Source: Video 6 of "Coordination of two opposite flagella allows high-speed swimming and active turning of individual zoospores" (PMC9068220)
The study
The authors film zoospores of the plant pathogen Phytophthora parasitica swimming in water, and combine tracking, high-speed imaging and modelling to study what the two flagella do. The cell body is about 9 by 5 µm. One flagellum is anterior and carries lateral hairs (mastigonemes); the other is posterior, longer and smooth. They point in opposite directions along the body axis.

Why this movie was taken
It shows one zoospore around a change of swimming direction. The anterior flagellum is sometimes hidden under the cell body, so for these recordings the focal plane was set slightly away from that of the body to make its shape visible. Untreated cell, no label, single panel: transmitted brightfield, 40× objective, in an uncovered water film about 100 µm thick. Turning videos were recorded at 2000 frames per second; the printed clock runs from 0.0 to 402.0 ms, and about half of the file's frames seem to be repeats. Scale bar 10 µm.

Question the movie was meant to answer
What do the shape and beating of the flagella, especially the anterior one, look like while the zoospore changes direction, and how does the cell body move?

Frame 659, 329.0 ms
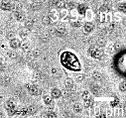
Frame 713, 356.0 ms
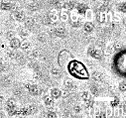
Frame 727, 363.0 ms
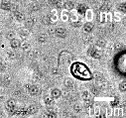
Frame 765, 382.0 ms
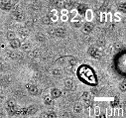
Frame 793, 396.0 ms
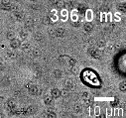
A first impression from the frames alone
The posterior beat restarts soon after the flagellum is strongly bent, so bending itself could be the trigger. Seen: no clear waves from about 76 to 350 ms, while the flagellum is straight or gently arced. Rhythmic shape changes appear at about 351 ms, within a few tens of milliseconds of its sharpest bend. Established: imposed bending can start beating in some quiescent cilia and flagella, and several models let curvature control dynein. Inference: once the anterior flagellum pulls the body past the paused one, the resulting fold could restart the second motor. The cell would then need no separate timer, and pause length would depend on how fast the body swims past. This is an alternative to the calcium switch in the summary. If dynein causes the fold, the order of cause and effect reverses.

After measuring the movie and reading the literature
Paused tail restarts while folded behind the cell
In two of two turns where it could be seen, the swimming spore's paused rear tail began beating again while still folded round the back of the body, but this cannot show whether the fold or an internal timer or signal restarted it.

The claim needs restart to follow bending rather than elapsed time. That test needs many turns or an imposed bend, and could not be run: two turns are usable. What holds is narrower. In 2 of 2 turns where it could be seen, the paused rear flagellum began beating again while folded round the back of the cell.

In Video 6 the posterior flagellum beats widely until about 30 ms, in small waves until about 78 ms, then becomes a smooth line. Its contrast flickers like background, unlike in the small-wave phase, though beating below about 0.3 µm is not excluded. The front flagellum pulls the body back past this line. From 328-333 ms a fold appears round the rounded end, radius 2.2-2.8 µm with no clear peak. It stays still until 346 ms, moves at 347 ms and beats at about 120 Hz. So 'straight or gently arced' until 350 ms is wrong, and a peak bend just before restart is not shown; the base is hidden before 328 ms.

Video 5 shows the same order: stop near 330, fold in view at 609-629, restart at 623-631, tightest radius 3.4-3.9 µm. Video 4 hides the flagellum.

Against an immediate bend switch: the tighter fold waited about 13 ms, more than a beat; the two restart radii differ; and an earlier opposite-sense arc in Video 5, locally 3.5-6.8 µm, gave no restart. Against a pure timer: two pauses, 269 and 293-301 ms, are few, and folding may take about as long. In Video 5 the fold was still tightening before restart, which fits a bend trigger or an active first stroke. A near-stop and regrowth without folding in Video 5 would count against bending, but may be a rolled beat plane.

I put an internal signal with a passive fold at 50% and a bend trigger at 25%. Cause is untested, and nothing here extends beyond these two cells.

The source paper says the posterior flagellum is immobile and then resumes, and Fig. 4F draws it bent back and then wavy. No trigger is given in the passages searched. Mechanical induction of beating is known in sea urchin sperm, as cited in PMC10061002; the primary papers were not opened. What is left as new is the timing and fold radius in two turns. Many turns at different swimming speeds would decide: a timer gives constant pauses, a bend trigger longer ones in slow cells.

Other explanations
(1) Bending triggers the restart, about 25%. For: 2 of 2 visible restarts start in a folded flagellum; mechanically induced beating is known in sperm. Against: no common radius, about 13 ms of visible stillness in the fold, and Video 5's earlier opposite-sense arc, locally nearly as tight (3.5-6.8 µm), with no restart for about 250 ms. A delayed, position-specific or sense-specific trigger survives. (2) Unfolding, tension or flow as the rear pulls away, about 10%: body speed is about 200-225 µm/s at 330-350 ms with no evident step in 10-ms samples; strain was not measured. (3) Cause reversed (dynein makes the fold as the first stroke), about 10%: against it, the main fold keeps about the same radius for over 10 ms; for it, the Video 5 fold tightens at 613-623 just before restart. (4) Artefact (ongoing beat hidden by edge-on view or defocus), about 5%: pause contrast flicker is at background level, but small beating is not excluded and focus changes during the movie.

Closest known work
Nearest opened: PMC9068220 (source): same cells, same fold-then-resume order; no trigger proposed in what was read. PMC10061002 (opened): Ciona sperm bend initiation; it states that mechanical stimulation induces bend propagation in sea urchin sperm (Eshel 1991; Izawa & Shingyoji 2020, induction of oscillation in demembranated immotile flagella). Same kind of effect, but imposed by an experimenter; those two papers were not opened. PMC11554144 (opened): P. infestans tumbling by flagellar desynchronization with a recovery stage; calcium suggested by analogy; no bend or restart timing in passages read. PMC4924999 (opened by keyword): abstract supports curvature control of Chlamydomonas beating; nothing found on restart. LEFT AS NEW: only the restart timing and fold radius in two turns; the trigger idea is untested.

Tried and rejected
Automatic curvature tracing followed the body halo and was discarded. Local circle fits in Video 5 were unreliable and replaced by column/row tracks; fits at 391, 401, 595-609 and 627 are contaminated or poor. Possible counterexample: in Video 5 at about 170-230 the straight posterior flagellum falls to 0.14-0.19 µm deviation from a line, as low as in the pause at 332-345 (0.147), and regrows to about 0.4 µm by 270-300 with no fold. This counts against the bend trigger if it is a real near-stop. I do not count it as a restart, because beaded flagella suggest the beat plane rolled edge-on; that was not tested. The 460-545 control in a check was too noisy to use. Video 4 could not be tested.

